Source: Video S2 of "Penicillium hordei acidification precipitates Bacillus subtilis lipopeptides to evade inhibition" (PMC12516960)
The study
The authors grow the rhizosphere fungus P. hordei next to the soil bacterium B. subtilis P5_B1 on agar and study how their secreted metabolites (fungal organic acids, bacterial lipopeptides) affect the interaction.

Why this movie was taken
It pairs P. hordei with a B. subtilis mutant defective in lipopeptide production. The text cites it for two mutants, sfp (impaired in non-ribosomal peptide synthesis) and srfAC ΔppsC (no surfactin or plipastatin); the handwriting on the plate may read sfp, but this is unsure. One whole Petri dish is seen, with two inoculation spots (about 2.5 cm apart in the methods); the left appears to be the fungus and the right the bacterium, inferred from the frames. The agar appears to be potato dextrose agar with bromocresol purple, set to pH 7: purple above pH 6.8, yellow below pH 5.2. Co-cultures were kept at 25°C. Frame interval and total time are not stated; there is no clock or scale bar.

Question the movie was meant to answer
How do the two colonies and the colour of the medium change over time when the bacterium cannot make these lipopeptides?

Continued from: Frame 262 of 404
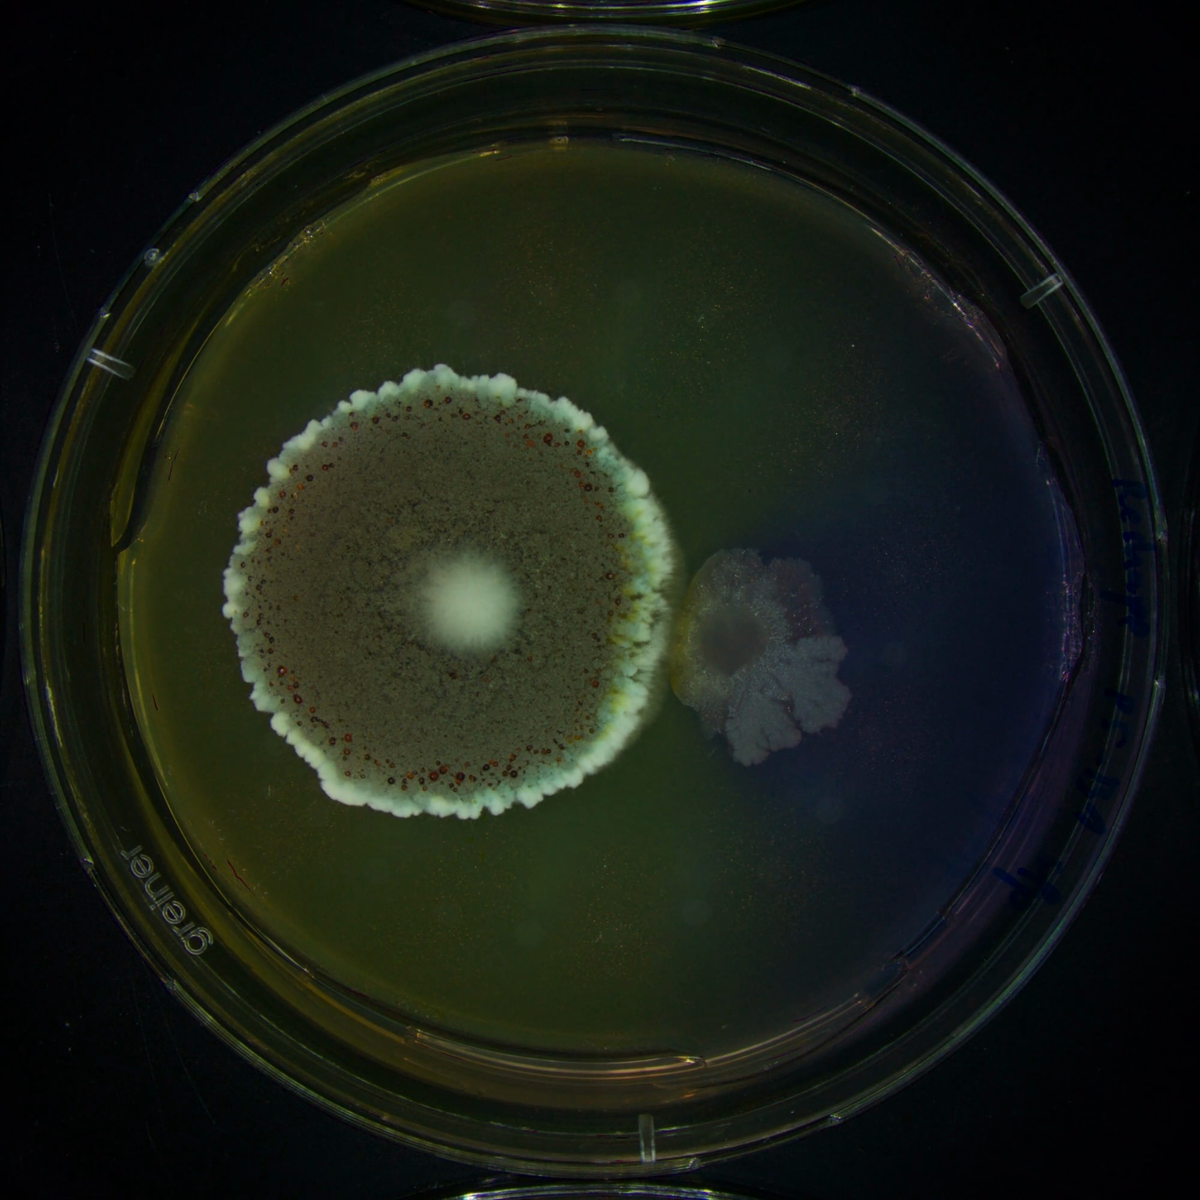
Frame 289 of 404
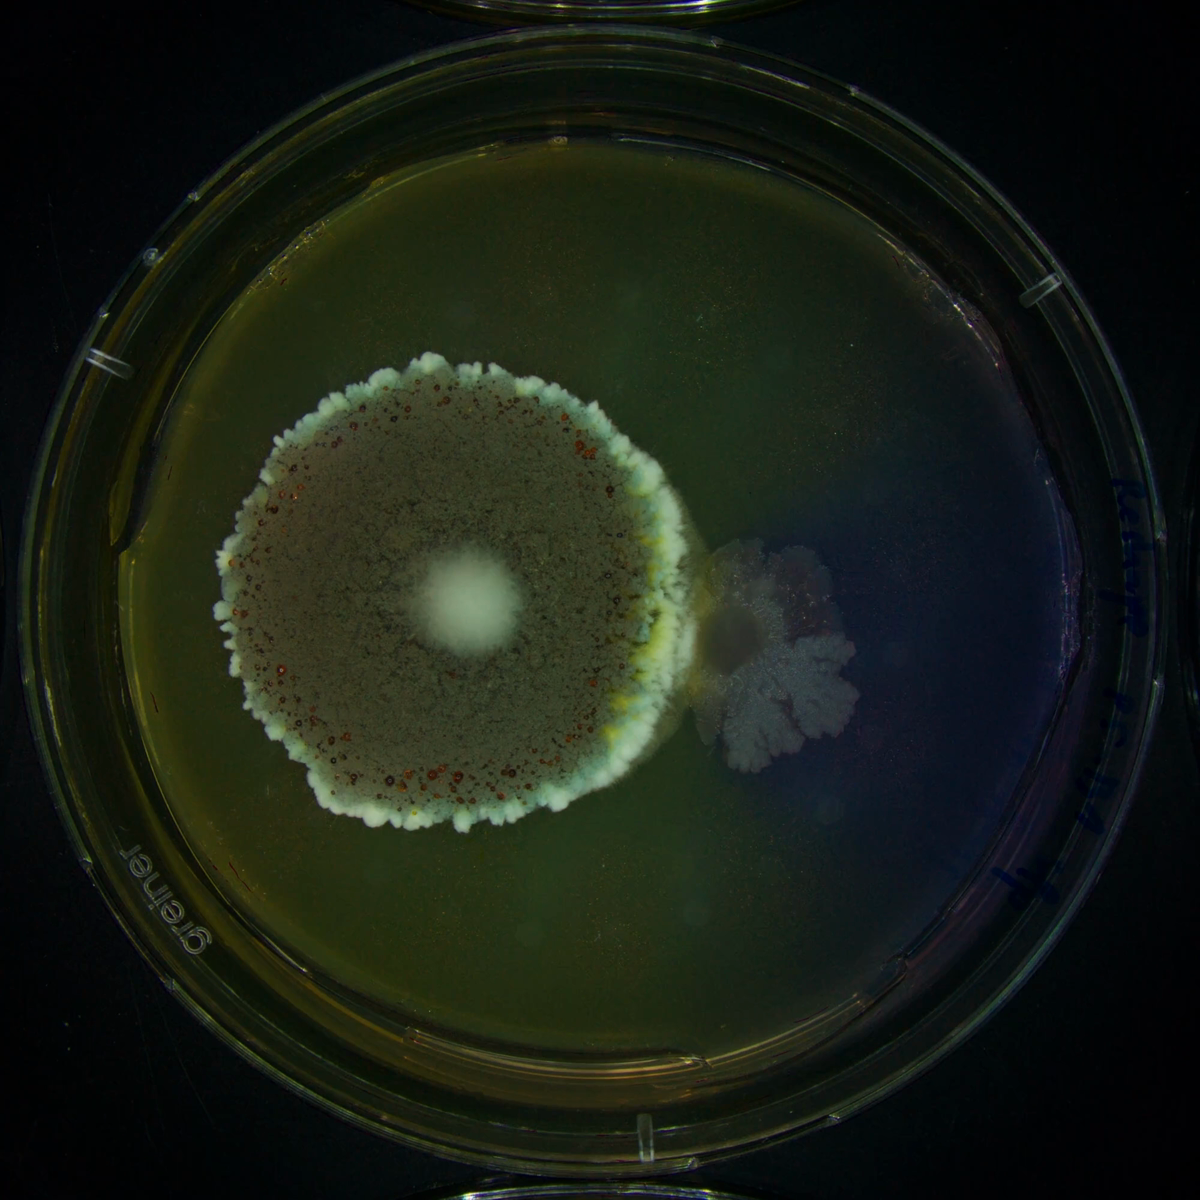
*P. hordei* now moves onto the bacterial colony, with its facing margin advancing three to four times as far as the opposite one. The facing mat has speeded up rather than merely kept going, covering per frame well over half as much again as in the previous interval. The dense mat crosses the line where the mutant's facing edge had stood, and a sparse fringe runs ahead beside the contact, so the fungus probably overgrows the bacterial rim. Less acidic agar or nutrients from bacterial cells might favour growth there, while acid or depletion slows the far side. The contact tufts turn more strongly yellow, suggesting extra pigment or an altered chemical environment, but not arrest.

The mutant's facing half becomes fainter, and its pale texture retreats toward the far-side lobes, which still extend slightly. Thinning, lysis or reduced matrix could explain this; cell death cannot be judged here. The basic sector behind it persists but shrinks at its flanks, so acid still gains ground.

Away from contact, the fungal rim frays into separate small tufts, while the central tuft barely widens.

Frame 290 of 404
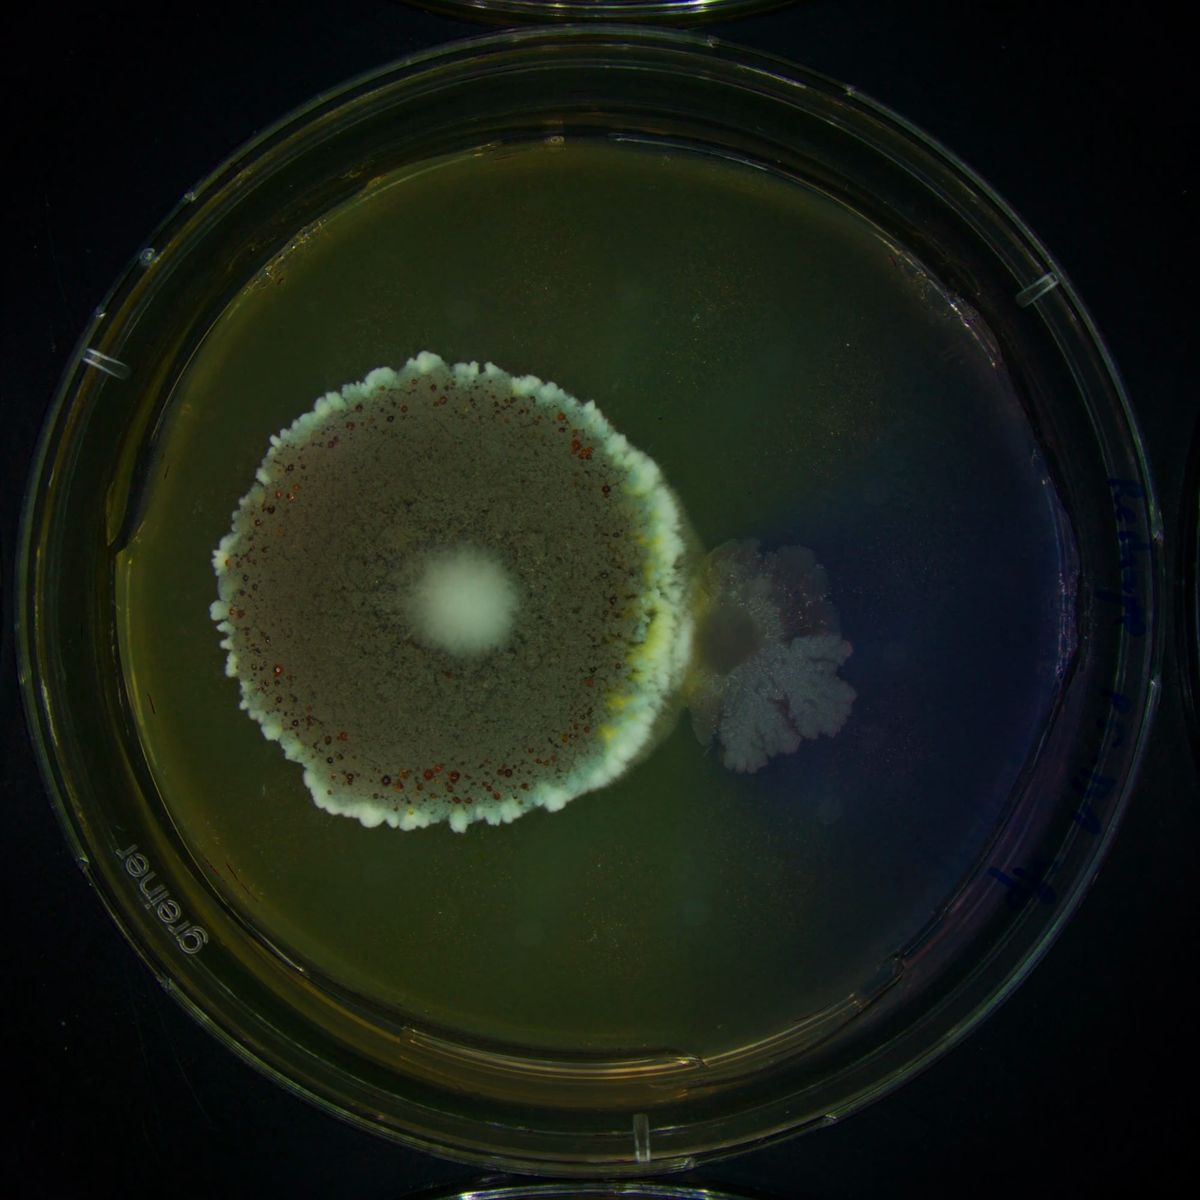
Neither partner visibly changes over this single-frame step. *P. hordei* keeps the same scalloped rim, yellow contact tufts, exudate beads and sterile-looking central tuft. The bacterial mutant keeps its faint facing half and paler far-side lobes, and the basic sector behind it holds its outline. The whole dish shifts slightly, carrying both colonies with it, so their displacement is not growth.

This stability suggests that overgrowth at the contact, if that is what is under way, is gradual: one frame interval is too short for hyphal extension, bacterial thinning or acid diffusion to show at this scale. It gives no evidence that the fungus has stalled or that the bacteria have begun to resist.

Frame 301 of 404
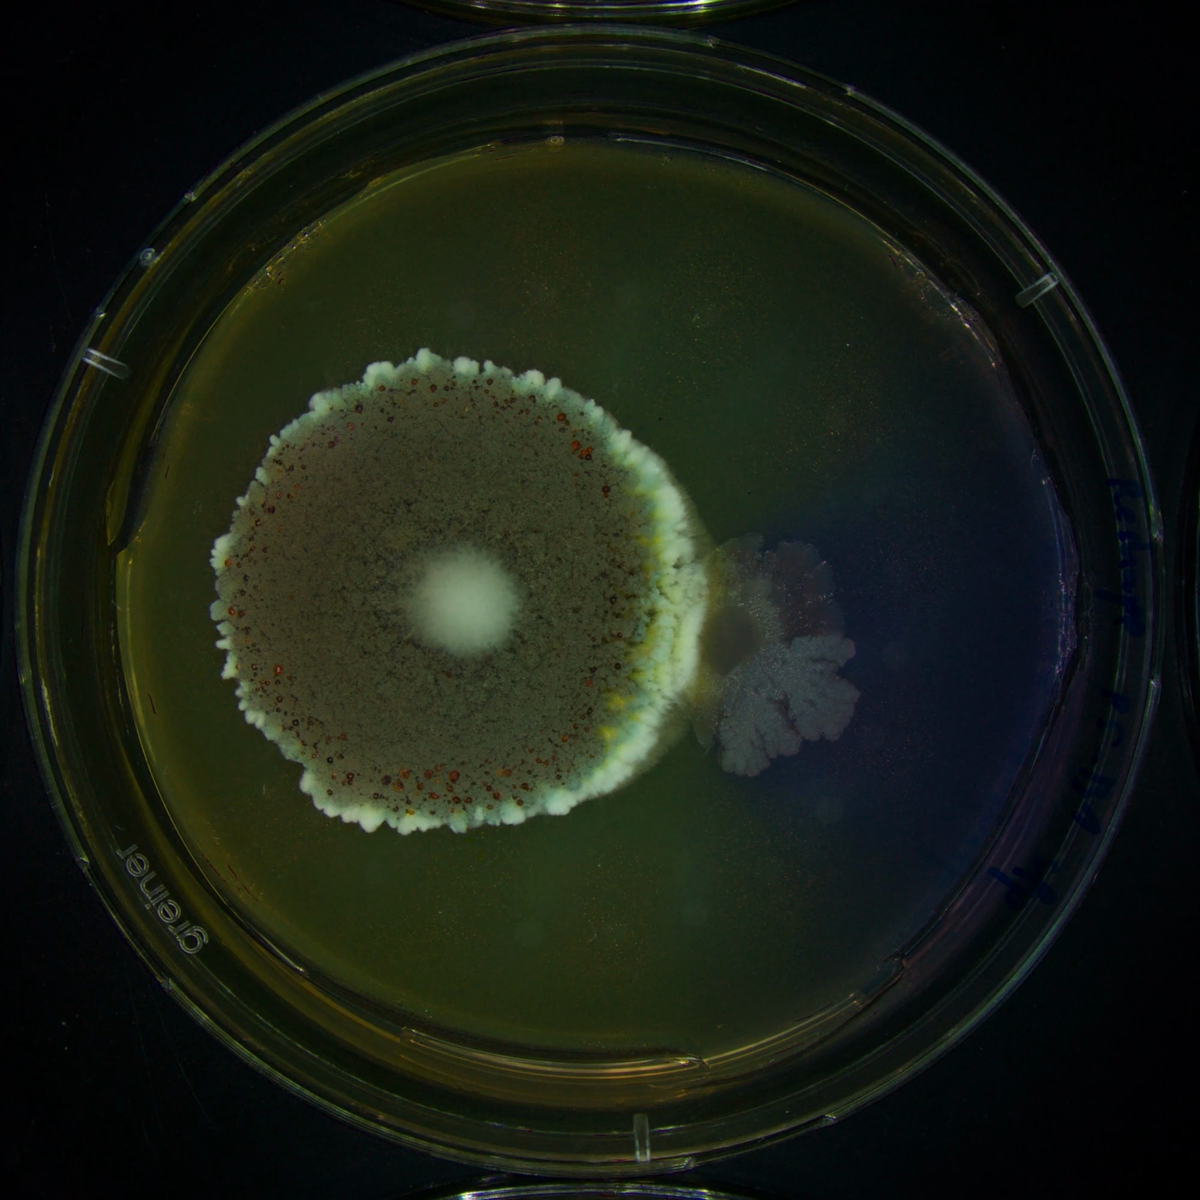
*P. hordei* now puts nearly all its visible growth into the contact side. Its dense facing margin advances slightly but steadily over the bacterium's near rim, while the opposite margin barely moves, and the sparse fringe keeps its lead beside the contact. Because the pigmented zone hardly follows, the pale facing rim thickens, so hyphal growth there is outrunning conidiation. Strong yellow now lies mainly at the inner part of this rim, behind whiter new tufts; the pigment probably develops, or is retained, in somewhat older hyphae rather than at the tips.

The persistent one-sided growth fits a local advantage, such as higher pH or bacterial nutrients, but slowing elsewhere through acid or depletion remains possible.

The mutant is not wholly inactive: its far-side lobes creep outward, though its facing half stays thin and its old inoculation spot is still visible just ahead of the fungal mat. The basic sector behind it shows no clear change, so neutralisation may continue there.

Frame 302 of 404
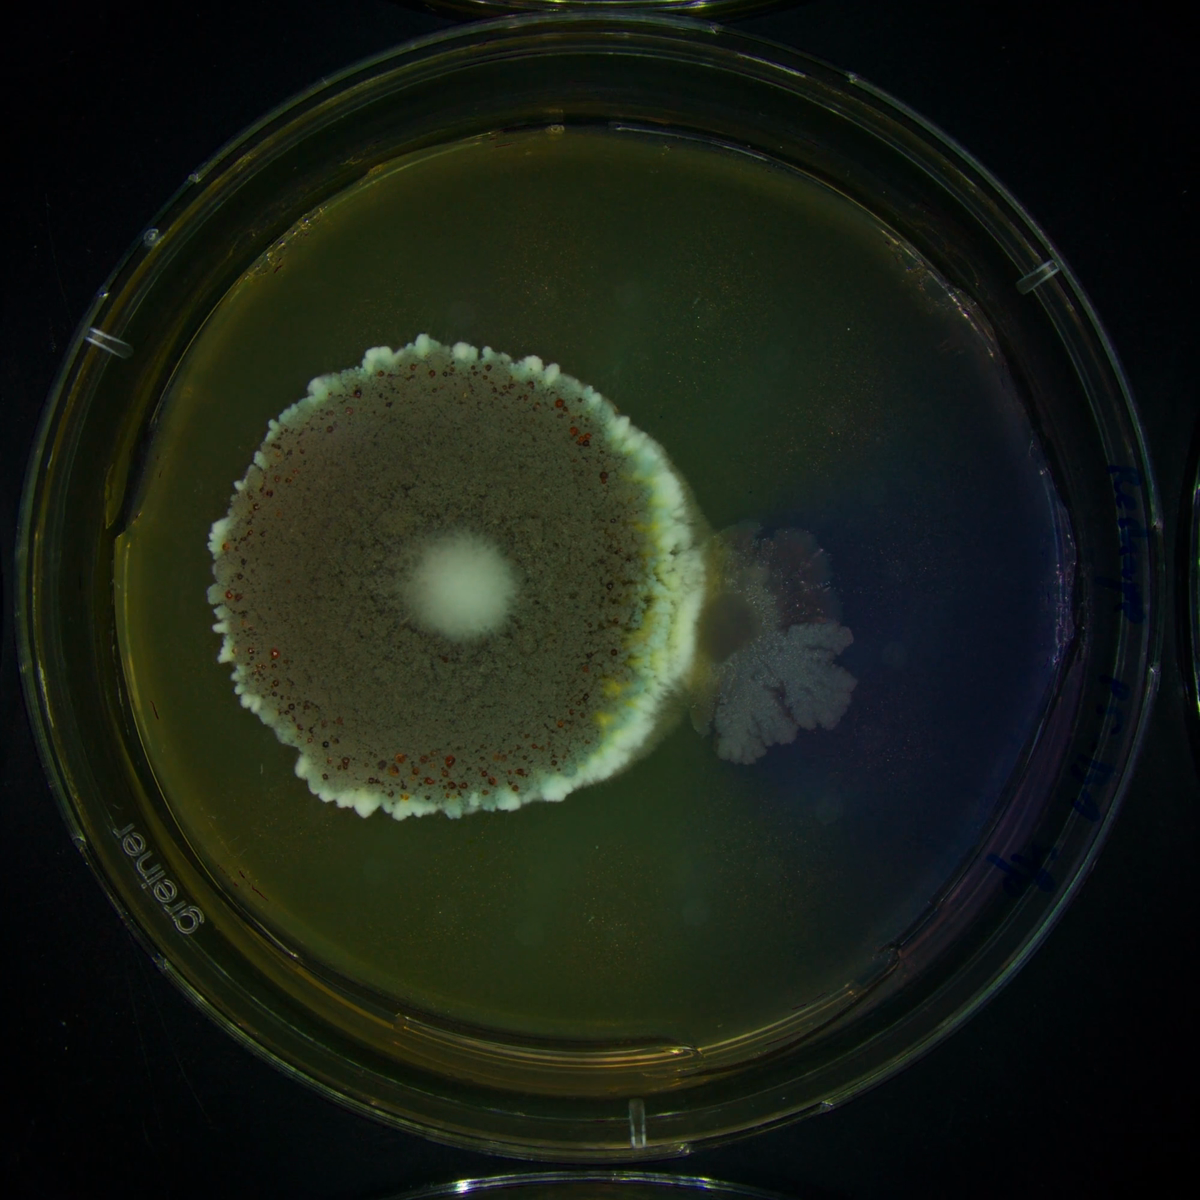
Neither partner visibly changes over this single-frame step. The whole dish moves and turns slightly, carrying both colonies with it, so their displacement is neither growth nor retreat. *P. hordei* keeps the same overall width, thickened contact rim with yellow behind its paler tufts, and sparse fringe beside the bacterium. Its exudate beads and sterile-looking central tuft are also unchanged. The mutant keeps its thin facing half and lobed far side, with its old inoculation spot still exposed just ahead of the dense mat, while the basic sector behind it holds its outline.

The one-sided advance described in the last note is therefore too slow to register in one interval, as expected if hyphae are gradually colonising the bacterial rim rather than the bacterial colony collapsing suddenly. The step cannot tell us whether bacterial neutralisation is still active or the remaining basic agar simply has not yet been reached by acid.

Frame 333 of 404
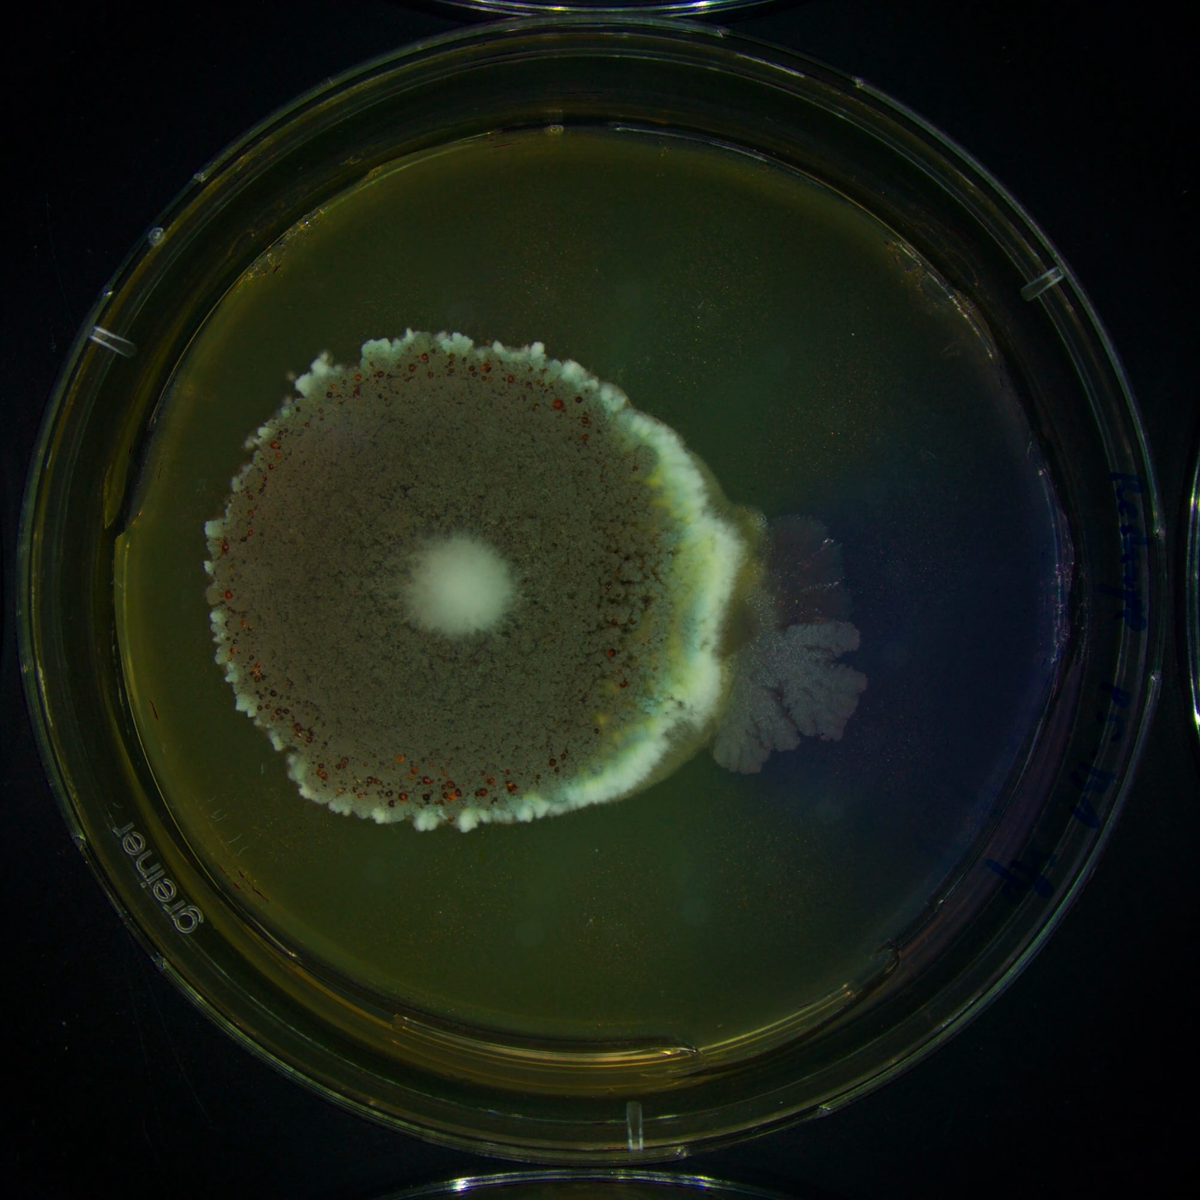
*P. hordei* pushes further over the bacterial mutant, and its facing side bulges into the space the bacteria occupied. The dense mat advances there several times farther than on the opposite side and covers much of the old bacterial inoculation spot, while the sparse fringe moves ahead across the thinned half. This sustained asymmetry strengthens the case for a local benefit, such as less acidic agar or nutrients from bacterial cells and matrix, though the frames cannot separate them.

Conidiation is now following into this new growth: the inner facing rim turns from yellow to blue-green, and dark beads, probably exudate, become more evident behind it. The yellow was therefore probably at least partly a stage of maturation, as in the earlier wave, rather than a lasting response to the bacteria. Away from contact, the rim remains a frayed set of small tufts.

The mutant's far-side lobes still creep outward, and the basic sector behind them persists, so the uncovered bacteria may still be neutralising acid.

